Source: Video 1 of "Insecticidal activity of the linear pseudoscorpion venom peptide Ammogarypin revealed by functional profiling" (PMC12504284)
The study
The authors profile the bioactivity of Ammogarypin, a synthetic 46-amino-acid linear peptide first identified in the venom of the pseudoscorpion Ammogarypus lawrencei. Among other assays, they inject it into insects and monitor them at 1, 3 and 24 h.

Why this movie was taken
It accompanies the injection assay in adult female Drosophila suzukii (3-7 days old), in which CO2-anaesthetised flies received 46 nL of solution. Tap water was the negative control, the insecticide spinosad (25 ppm) the positive control, and the peptide was given at 50, 100, 250 or 500 ng/μL. The file has no caption. It appears to be a series of separate clips in plain colour magnified view, each with its treatment and time printed at lower left: the first usable frame reads "Water injection after 1h", the last "Spinosad injection after 1h". Peptide clips probably lie between, but their doses and times are not known from these frames. No fluorescent marker; frame interval and scale not given.

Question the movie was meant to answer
How do the posture and movement of flies compare between the injected treatments?

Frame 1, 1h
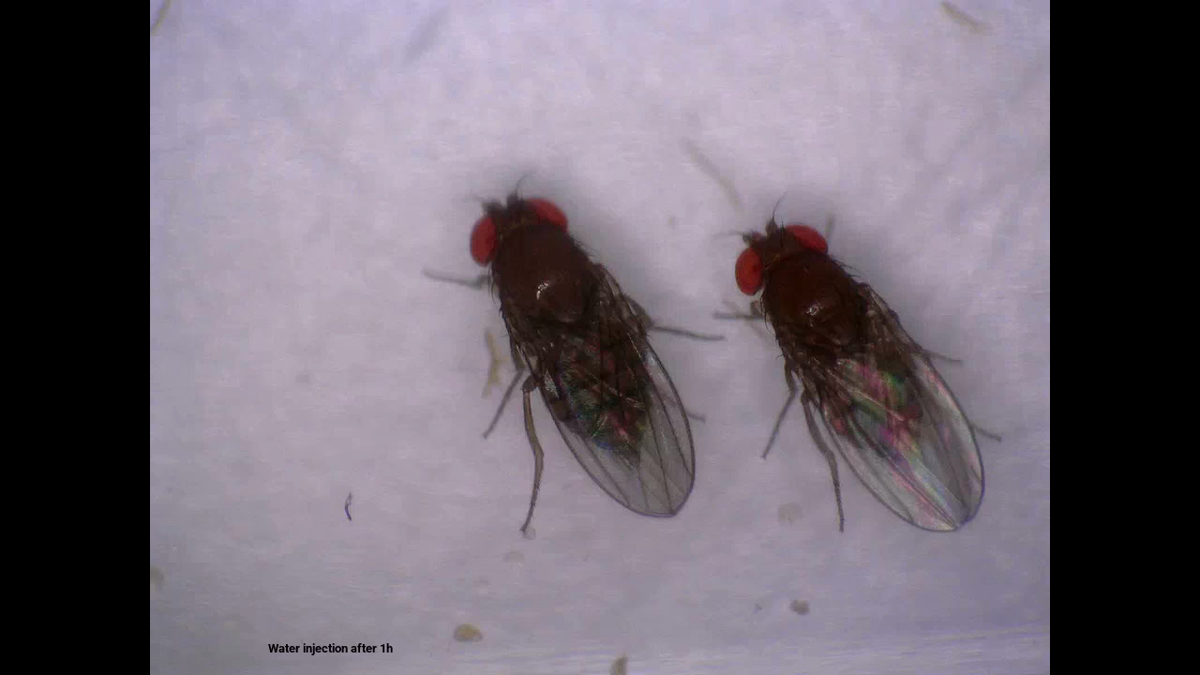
These two water-injected *Drosophila suzukii* females are holding a normal standing posture an hour after injection, so the motor system appears to have come through both the CO2 anaesthesia and the needle wound. Each fly is dorsal side up, with legs planted out to both sides, head in line with the thorax, antennae forward and wings folded flat over the abdomen; the wings lack the dark tip spot of males.

Standing is active work. In insects generally, leg sense organs report load and joint angle to the ganglia fused within the thorax, whose motor neurons drive leg muscles through glutamate synapses, while acetylcholine carries much of the excitation within the central nervous system. Because circulation is open, an injected compound spreads through the haemolymph and bathes muscles and other tissues directly, although a glial blood-brain barrier shields the neurons and could limit a 46-residue peptide.

The experiment asks whether Ammogarypin disturbs this control. Spinosad sets the positive reference: it is known to act mainly on nicotinic acetylcholine receptors, causing involuntary contractions, tremor and eventually paralysis. Water shows the cost of handling, wounding and added volume alone. One still frame cannot establish walking or grooming, but it shows no collapse, leg curling or wing splaying.

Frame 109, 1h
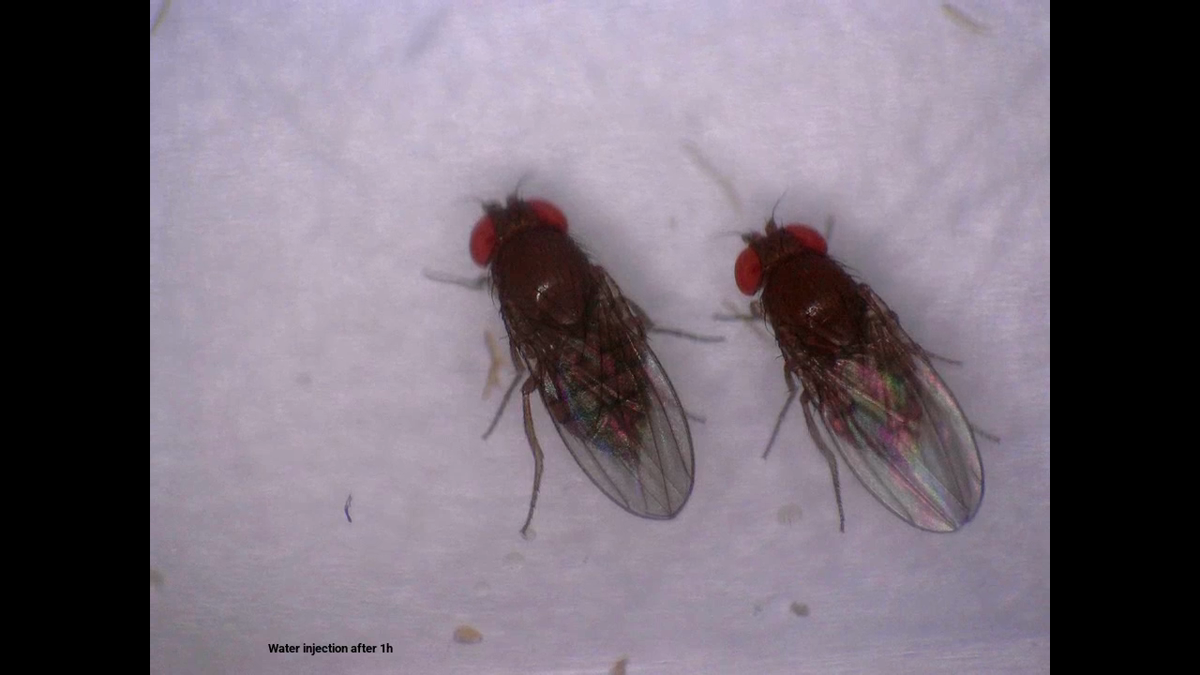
Both water-injected females stay still: their feet keep the same footholds, and their heads, antennae and folded wings hold position with no step, grooming stroke or wing flick. This fits quiet standing, in which slow motor neurons probably keep low, steady tension in the leg muscles while walking and grooming circuits are idle. Flies often rest this way between bouts of activity.

The control therefore shows no obvious tremor, spasm or progressive leg collapse, the signs that would suggest over-excited cholinergic circuits, although twitches falling between the sampled frames could be missed. Stillness is also ambiguous, since lingering anaesthesia or injury could suppress movement too. The upright, splayed stance makes rest more likely, but my earlier statement that the motor system had come through was too strong, because only a spontaneous or provoked movement would demonstrate working motor control. Immobility alone in a later clip will not indicate poisoning.

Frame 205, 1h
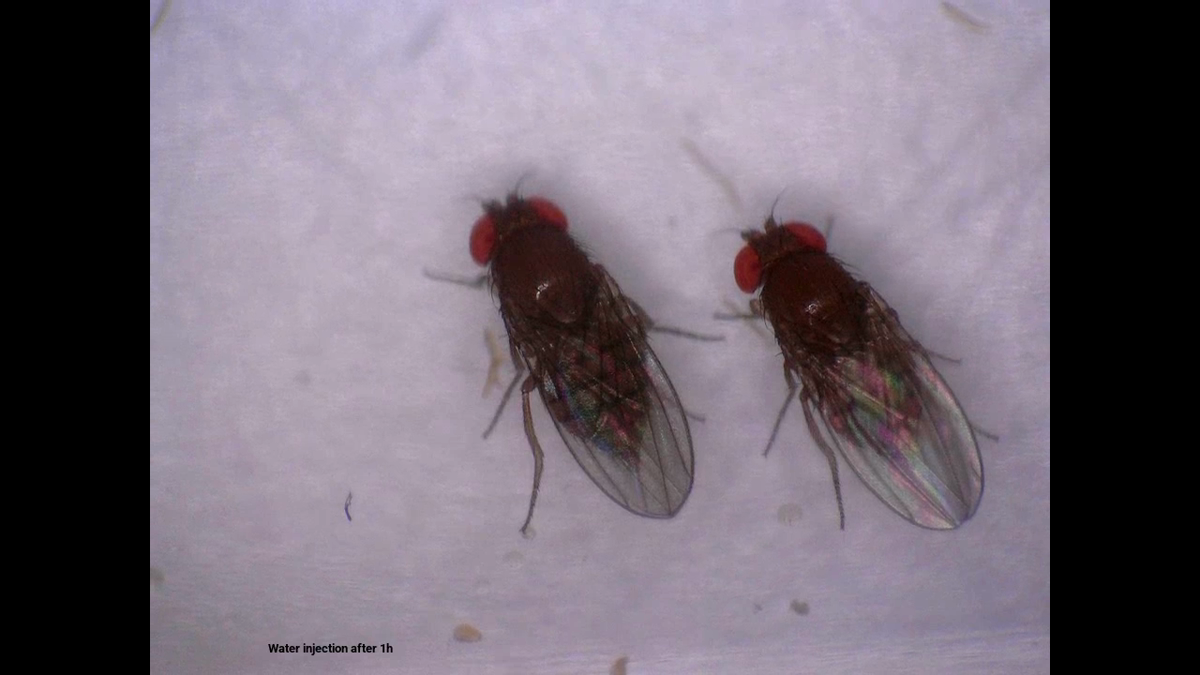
Both water-injected females are still holding the same quiet stance: feet stay on the same footholds, and neither fly visibly steps, grooms or flicks a wing. The tiny offset of the right-hand fly is too small to separate from image shift, so I would not count it as a postural adjustment.

The longer hold slightly strengthens the case against continuous coarse tremor or progressive loss of leg support, because neither body sinks and no leg curls inward. If these flies are resting, leg motor neurons are probably maintaining a steady output, corrected by feedback from leg load and position sensors. That remains a guess, since splayed legs can also prop up a fly passively, and I earlier leaned too far toward rest on the strength of the stance alone. A righting or touch test would separate resting from suppressed flies.

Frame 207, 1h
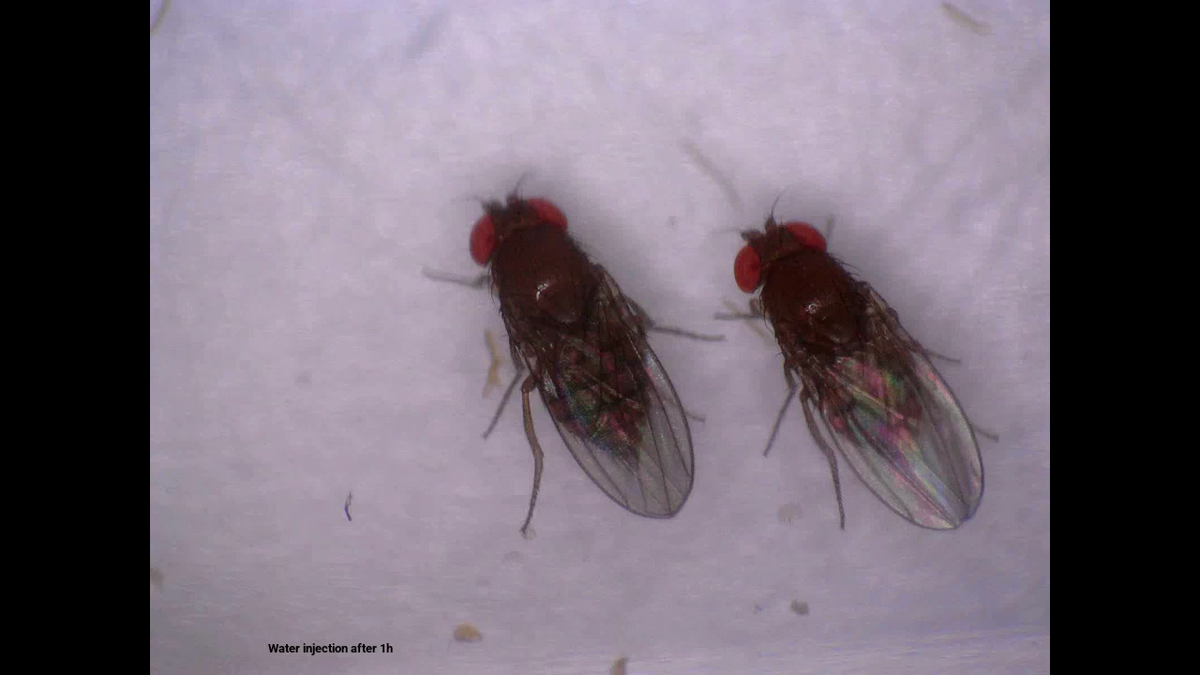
Neither water-injected female visibly changes: all the visible feet keep their footholds, heads and antennae hold their angles, and the wings stay folded, so their leg and wing motor systems produce no detectable movement. The wing sheen over the left-hand fly's abdomen differs slightly, but the wing outline and abdomen do not shift measurably. Small abdominal movements, which in insects can help ventilate the tracheae and move haemolymph, could alter that sheen, but so could lighting or video compression, so I would not count it as evidence of pumping.

The control therefore still offers a baseline of stable posture without visible convulsion, and not yet one of demonstrated mobility. Any comparison with the peptide or spinosad clips should rest on tremor, limb position or loss of upright stance rather than on stillness.

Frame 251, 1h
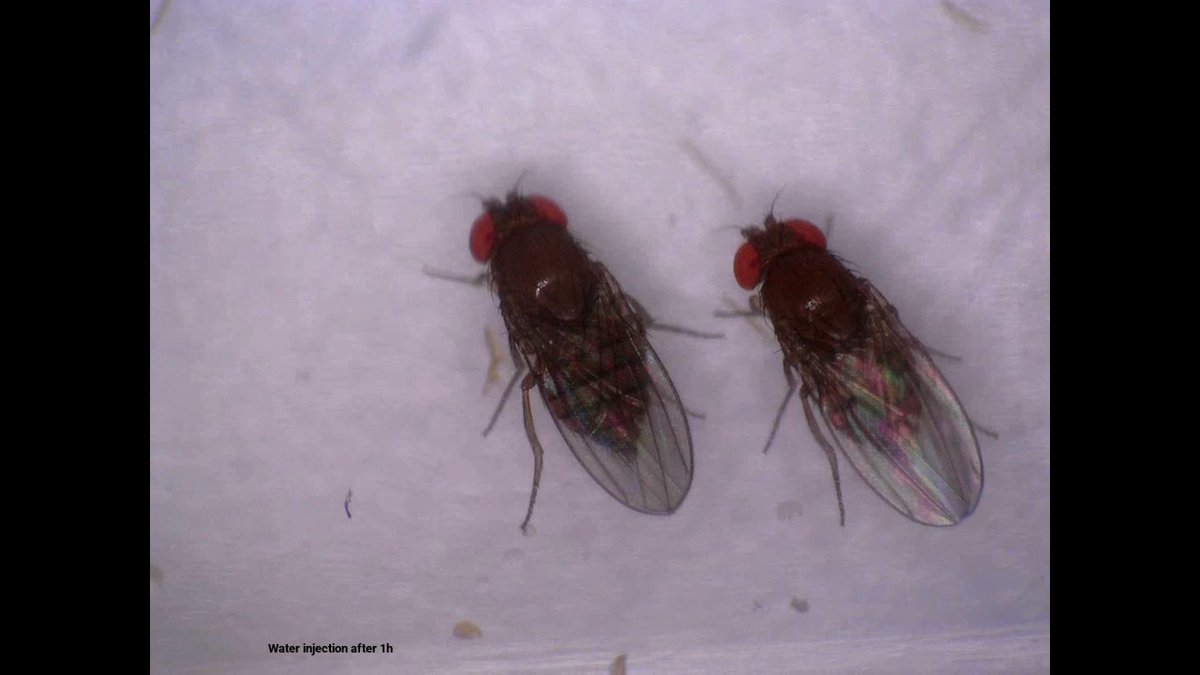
The left-hand water-injected female moves her abdomen slightly under her folded wings, while both flies otherwise keep the same still stance. Her abdomen and wing tips slide forward relative to her own thorax, by well under one per cent of her length, and then drift most of the way back. Her neighbour's abdomen and wings keep their spacing from the thorax, and the shift begins before a small movement of the whole image, so neither lighting nor camera shift explains it well.

Abdominal body-wall muscles are probably contracting gently, or gut or ovary movements are shifting the abdominal wall. In other insects such movements help move haemolymph and ventilate the tracheae, but one slow forward-and-back excursion is not a pumping rhythm. A slight movement at the wing hinges could carry the wing outline and change the view of the abdomen in the same way.

Neither fly changes footholds or antennal posture. Walking ability therefore remains untested.

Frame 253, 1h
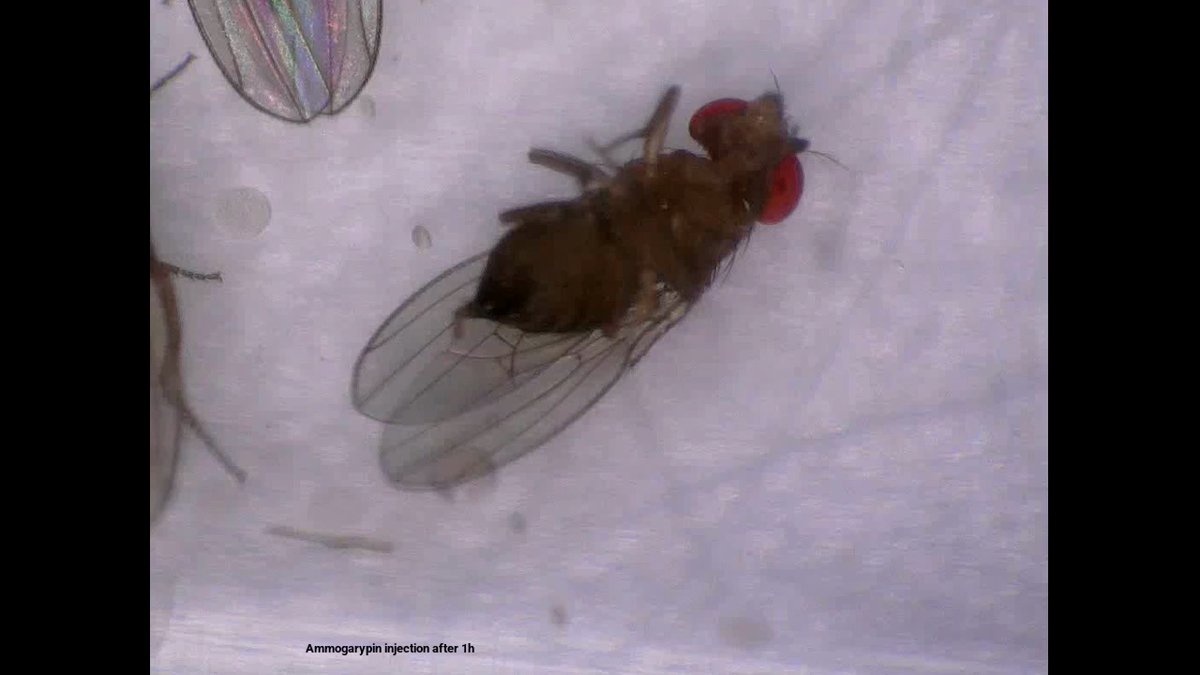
This is a new clip with different animals. An Ammogarypin-injected female (dose not printed) is not standing at 1 h: she lies on her side, partly belly up, with both wings beneath her and to one side. Several legs are bent and off the surface, so they bear no load, unlike those of the water-injected pair. A pale, blurred structure stands out from the front of her head and covers the base of one antenna, probably her proboscis extended toward the viewer.

A healthy fly on its back normally rights itself within seconds, using leg and wing movements coordinated by the thoracic ganglia. Failure here could reflect disturbed neurons, weakened muscle or general tissue damage from the peptide in the haemolymph, but one still cannot show whether she is paralysed, struggling or mid-righting. Needle injury, lingering anaesthesia or how she was placed could also explain it.

Her neighbours may be faring better: one has neatly overlapped wing tips, and the other extends its visible legs outward. Both are cropped, so the effect cannot be called uniform. Leg movement is the key evidence to look for.

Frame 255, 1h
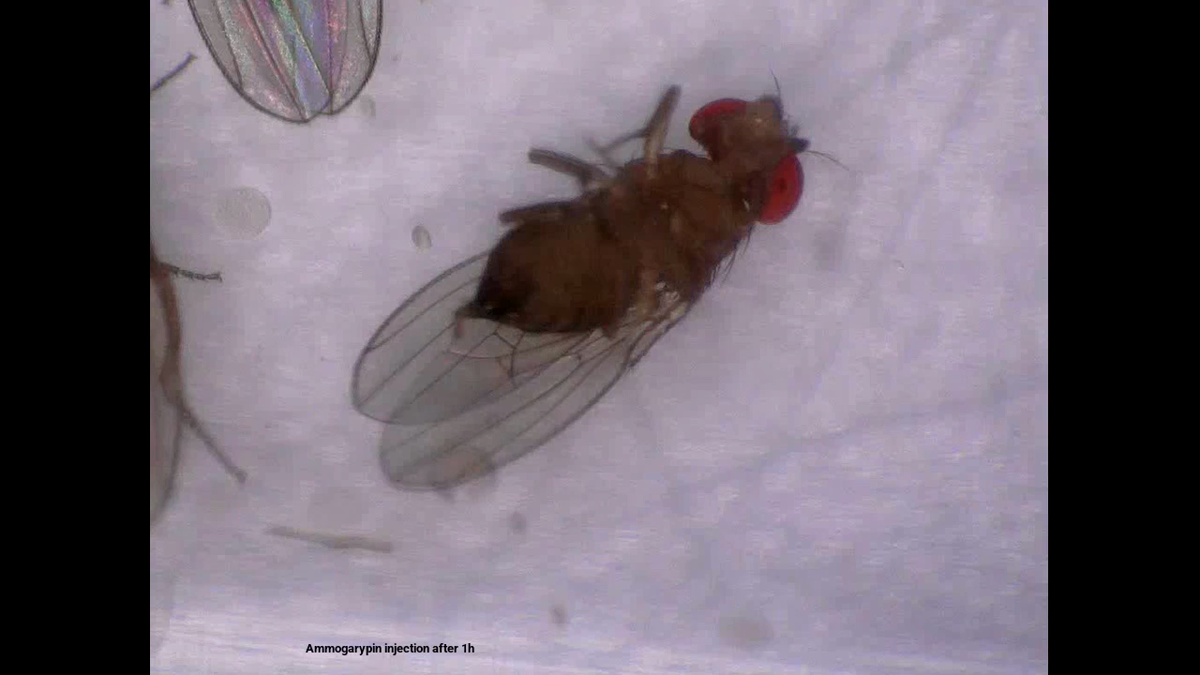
The Ammogarypin-injected female starts to draw in the structure at the front of her head, probably her proboscis, but makes no visible attempt to right herself. Its outer edge moves a short way toward the head while the eyes and antennae stay fixed. Her raised legs keep the same joint angles, and her wings neither beat nor push against the surface. This weakens the mid-righting and vigorous-struggle explanations, although the interval is too short to rule out occasional leg twitches.

Her bent legs do not by themselves mean that leg muscles are contracting. In small insects, passive elasticity of joints and muscles can outweigh the leg's weight and keep an unloaded leg flexed even without motor-neuron firing. Limp paralysis, sustained contraction or deep suppression of the legs therefore remain possible.

What separates her from the water controls is the absence of an upright stance. The visible parts of her two neighbours do not move, so they provide no further evidence of preserved or impaired motor control.

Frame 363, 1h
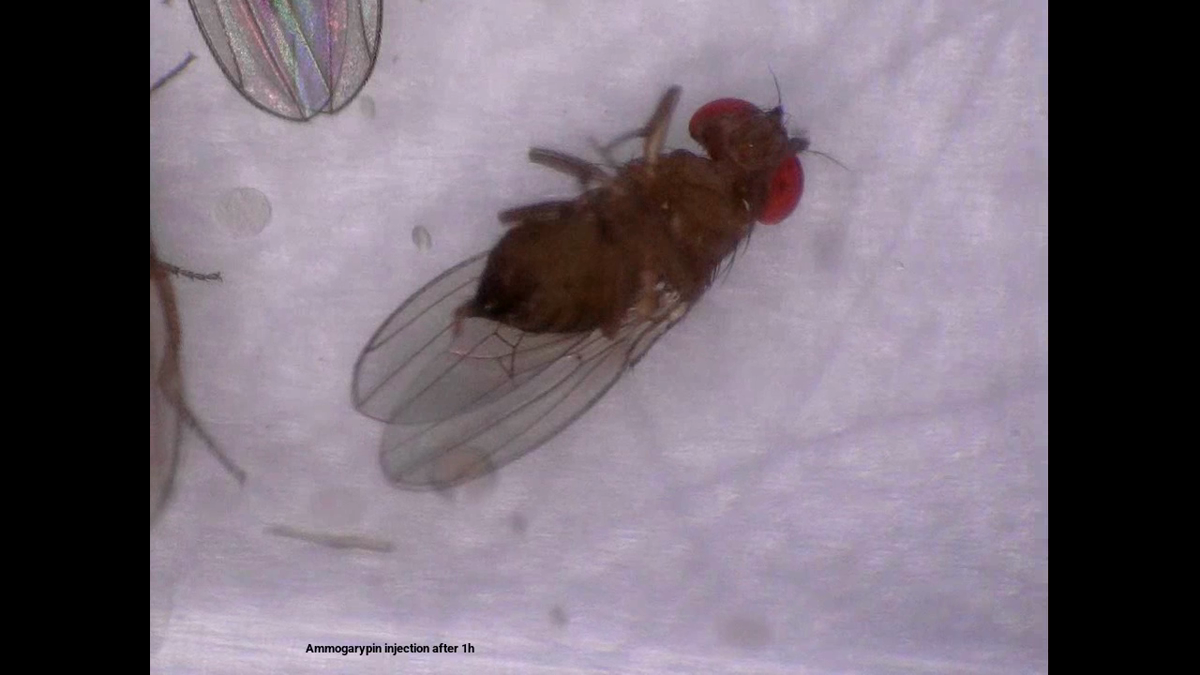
The Ammogarypin-injected female draws in her proboscis, the first clear movement in this clip. The pale structure sinks smoothly toward the head early in the interval and does not come out again, leaving the base of the antenna and the front of the head clear. The eyes, antennae and raised leg hold position throughout, so her head has not turned. The continuous path makes a compression change unlikely, although a regurgitated droplet taken back in could look similar.

In *Drosophila*, proboscis motor neurons lie in the lower brain, whereas leg motor neurons lie in the thoracic ganglia. A working proboscis beside motionless legs would argue against death and complete whole-body paralysis. It would not show that the peptide spares the brain, because passive recoil could also retract a proboscis. Her legs and wings still make no visible righting effort.

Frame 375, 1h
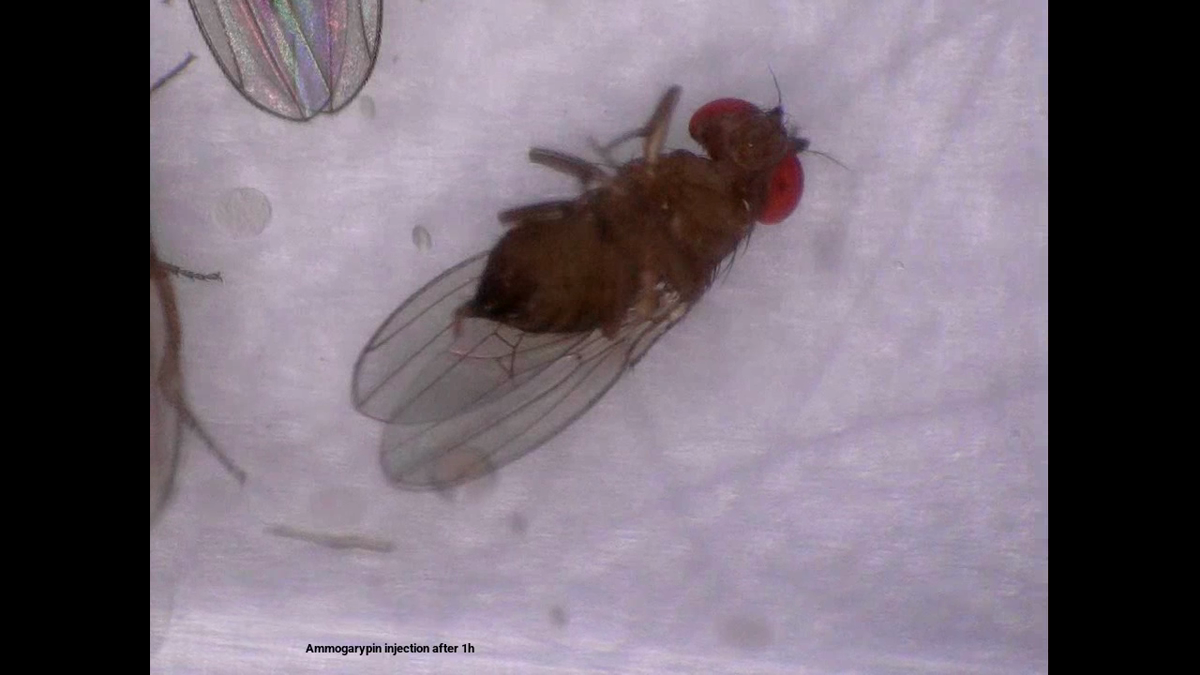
The Ammogarypin-injected female produces no detectable movement over this interval. Her raised legs keep the same joint angles, her antennae and wings hold position, and her abdomen keeps its outline. The earlier proboscis withdrawal is not followed by another extension, so this clip holds one such movement and does not show whether motor neurons or passive recoil drove it.

The lack of rhythmic leg jerks or wing tremor argues against ongoing coarse convulsions, but it does not separate limp leg paralysis from steady contraction. A peptide that blocked nerve firing, kept muscle membranes depolarised or damaged cells could each end in this stillness, so the posture does not reveal a mechanism.

The clip also does not show her standing beforehand. She may never have regained her feet after anaesthesia and injection.

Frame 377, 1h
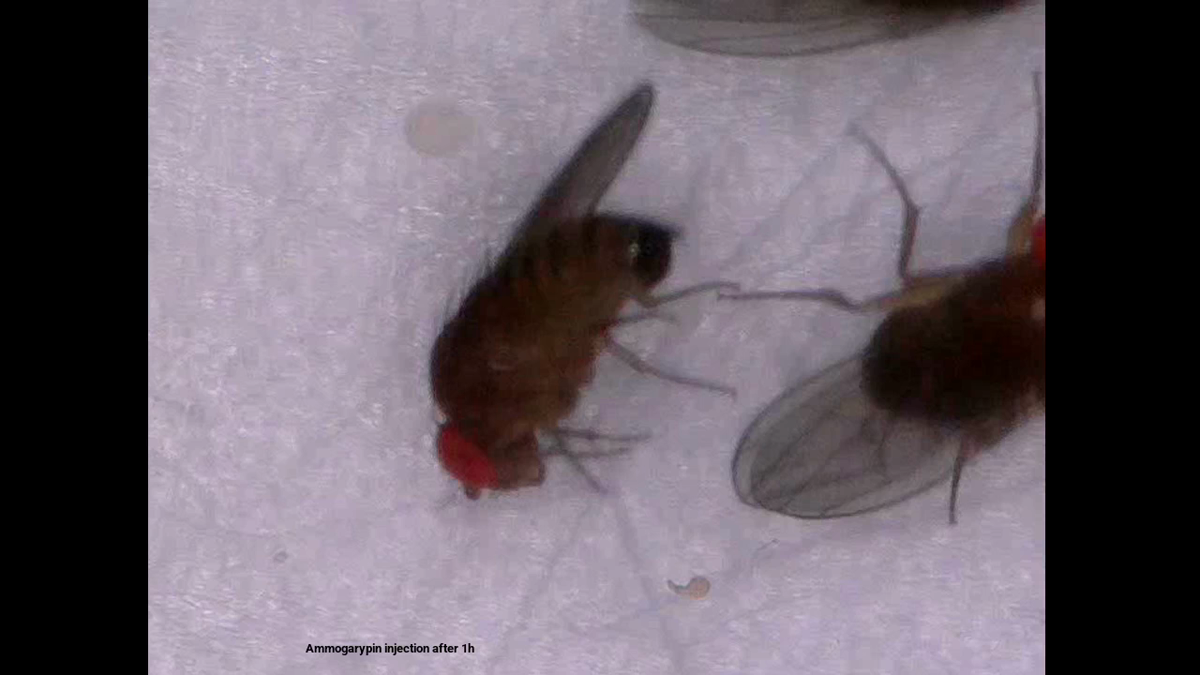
This is a new clip, and two more Ammogarypin-injected flies fail to stand at 1 h, so failed posture no longer rests on one animal. One lies on her side with her legs trailing away from her underside and her wings lifted clear of her abdomen. Her neighbour is also tipped over, with wings to one side and her visible legs stretched outward. The dose is not printed, and the group may differ from the previous one.

These legs are straighter than the bent legs of the earlier fly. The peptide therefore produces no single limb posture here, which would fit flies at different stages, at different doses or in different phases of leg movement. Lifted wings could mean altered tone in the small muscles at the wing hinge, or simply wings propped against the surface.

A single view of this pair cannot separate struggling from paralysis. Whether these legs move is the next test.

